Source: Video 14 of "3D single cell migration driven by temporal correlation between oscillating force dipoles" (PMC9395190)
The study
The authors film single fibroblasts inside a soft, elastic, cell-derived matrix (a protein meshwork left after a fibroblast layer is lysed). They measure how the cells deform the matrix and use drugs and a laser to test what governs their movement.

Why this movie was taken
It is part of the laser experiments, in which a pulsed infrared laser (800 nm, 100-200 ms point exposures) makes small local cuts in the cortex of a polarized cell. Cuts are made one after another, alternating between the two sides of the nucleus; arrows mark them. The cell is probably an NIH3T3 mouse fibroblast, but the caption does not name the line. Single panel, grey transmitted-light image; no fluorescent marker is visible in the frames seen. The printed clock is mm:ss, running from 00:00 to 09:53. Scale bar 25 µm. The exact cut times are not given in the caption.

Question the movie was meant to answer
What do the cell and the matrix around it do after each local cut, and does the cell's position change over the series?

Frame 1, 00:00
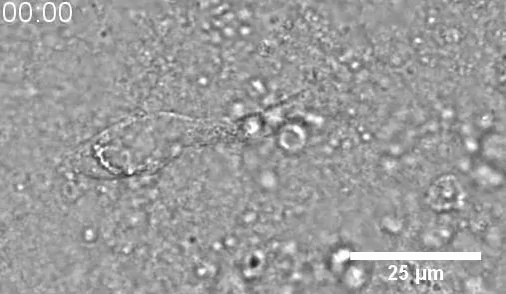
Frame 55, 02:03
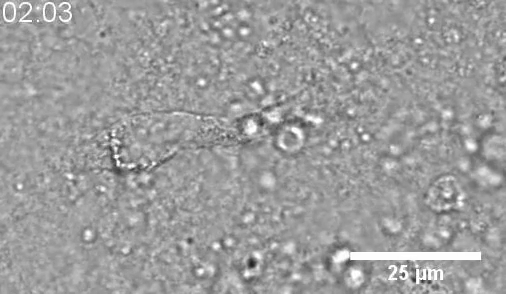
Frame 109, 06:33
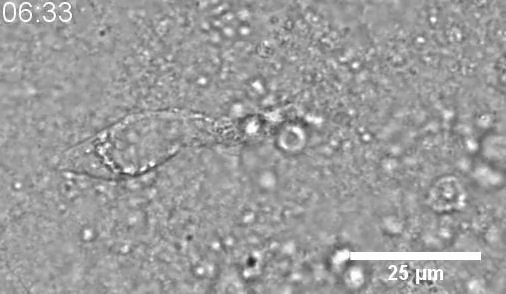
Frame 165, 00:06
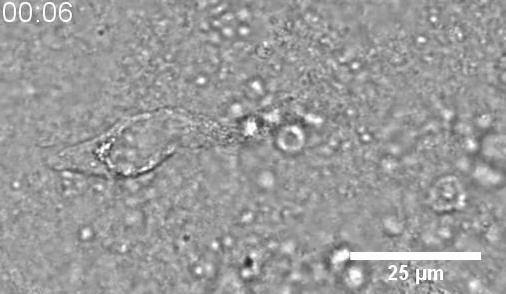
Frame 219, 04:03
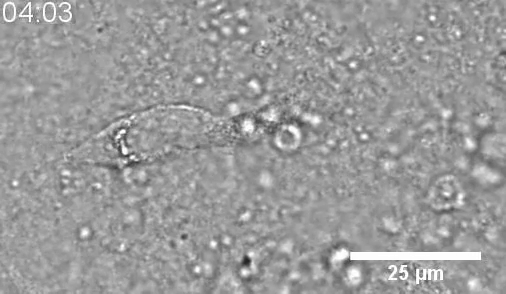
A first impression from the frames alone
Cuts on opposite sides of the nucleus still end in one-way progress of the cell body. Seen: the body moves toward the long extension after the first rear cut (then mostly returns), after the neck cut (and stays), and late in the third recording (and stays). If the uncut side simply won, the neck cut should have sent the body the other way. The rear tip moves much less than the nucleus, and the body fills the neck. Inference: the cell keeps an internal polarity that rectifies each disturbance, for example through weaker rear adhesions, so a cut triggers a step without setting its direction. The step may be mainly nuclear and body transport inside an anchored cell. Limits: one cell, one neck cut, no uncut control, and unrecorded breaks between recordings.

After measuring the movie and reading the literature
Front and rear cuts, one forward-moving cell
In one fibroblast cut by laser at the rear, then the front neck, then the rear again, the nucleus ended about 9 µm further toward the front, and after the single front cut the matrix contracted mostly beneath the rear and nucleus.

What cannot be shown comes first. This is one cell with one neck cut, no sham exposure and about 5 s of footage before each cut. The movie can say how the body and matrix moved, not whether a cut caused it.

Fibroblasts in this soft matrix contract at both ends. The cell was cut at the rear, the front neck and the rear again. After drift correction the rear border of the nucleus moved forward 3.4 µm after the first cut and returned almost fully. After the neck cut it moved forward about 2 µm by 98 s and further by 4 min, and stayed. After the third cut there was no prompt step; a 2.5 µm advance came at about 5-8 min and nearly half was lost. A prompt step thus followed 2 of 3 cuts and was kept after 1. Net gain was about 8.8 µm, 2.3 µm of it at splices. The rear tip looks nearly fixed, by eye only.

The one-way progress is the paper's own result: Figure 5d shows this cell and supplement 1b has a trace of the same shape. The paper names polarity as a condition. Its front-only cuts gave 0 to about 6 µm in 4 cells, against about 6 to 20-25 µm for 5 cells with alternating cuts, so cut placement may still matter.

What is left is the matrix after the neck cut. Off the cell, it contracted beneath the rear (-0.90±0.12) and nucleus (-0.57), resembling the rear-cut step (-1.08, -0.40). A planted neck contraction looks different. Stricter rows give the two cut-linked steps the strongest rear contraction in the movie. In 3 of 4 forward advances the rear bin contracted most.

Several measurements pull the other way. The neck was less open after the neck cut than after the rear cut, by 0.40±0.18, as a small local contraction would give. Stricter rows show no neck opening. The second rise after the neck cut was strongest under the nucleus. Quiet windows showed contractions up to -0.57 without matching advance. No release was detected after the neck cut. Uncut cells in the paper move faster and cycle every 8 min or so.

The reader's view that direction followed existing polarity rather than cut side is compatible with this cell and partly supported. Rectification by weak rear adhesion is untested. The deciding experiment is matrix strain after front cuts and sham exposures in many cells, timed against each cell's own rear cycle.

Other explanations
1. Spontaneous cycles of an already migrating cell, cuts irrelevant. For: the paper's uncut cells cycle every 8 min or so with about 2.5 µm amplitude and move faster, 0.79±0.44 µm/min, than this cell's 0.3; one of three recordings had its main advance about 5 min after the cut; no release was detected at the neck after cut 2. Against: two early steps in successive recordings, starting about 27-37 s and 52-62 s after the cut, with the two strongest rear contractions of the movie. About 40%; overlaps with the best explanation, since both have a polarised cell with rear contraction.

2. Local contraction at each cut, the paper's account. It fits cut 1. For cut 2 a purely neck-centred contraction does not fit, but a small one added to a rear contraction is not excluded, and the cell-covered strip was masked. About 25% as the main cause of the cut 2 step.

3. Elastic release, uncut side wins: the neck cut (1 of 1) did not send the body rearward and motion was delayed. About 5%.

4. Drift, focus or splice artefact: correction increases the advance. Near-cell frame differences rose about 2.5-fold (cut 1, like-for-like 5-s frames) and 1.8-fold (cut 2) while the far field stayed flat. Part of the 2.3 µm at splices may be artefact. About 5% for the main effect.

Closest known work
Nearest, opened: PMC9395190 (source). Same cell, same one-way motion, polarity named as a condition. It credits local contraction at each cut side.

Opened in passages: PMC8595366. In HL60 cells in channels, a strong myosin-II rear is refractory to optogenetic input and strong responders return to their original direction. Same idea of prior polarity limiting redirection; different cell and stimulus, no cutting.

Abstract only: PMC6863396 (RhoA-driven rear retraction in 3D), PMC7380942 (RhoA at the rear, Rac/Rho wave from the front), PMC7480866 (push-pull and rear-squeezing model).

Left as new: only the strain profile after one neck cut in one cell. Nine searches found no map of rear contraction after a front cut.

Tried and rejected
First strain summary used a far-field median sensitive to the distant field; replaced by axial slopes with planted contractions and strictly off-cell rows. The stricter rows did not reproduce the neck opening after cut 2.

One landmark was captured by the arrow overlay in the hold frames. Interpolated early times were replaced by the printed clock.

Not done, and no calls remain: automated rear-tip tracking; the same strain measurement on uncut Videos 7 and 8; planted contractions at several amplitudes or mixed rear plus neck.

Corrected from the first version: quiet windows number nine, not ten; near-cell frame differences rose 1.8 to 2.5-fold; the last advance was partly lost.

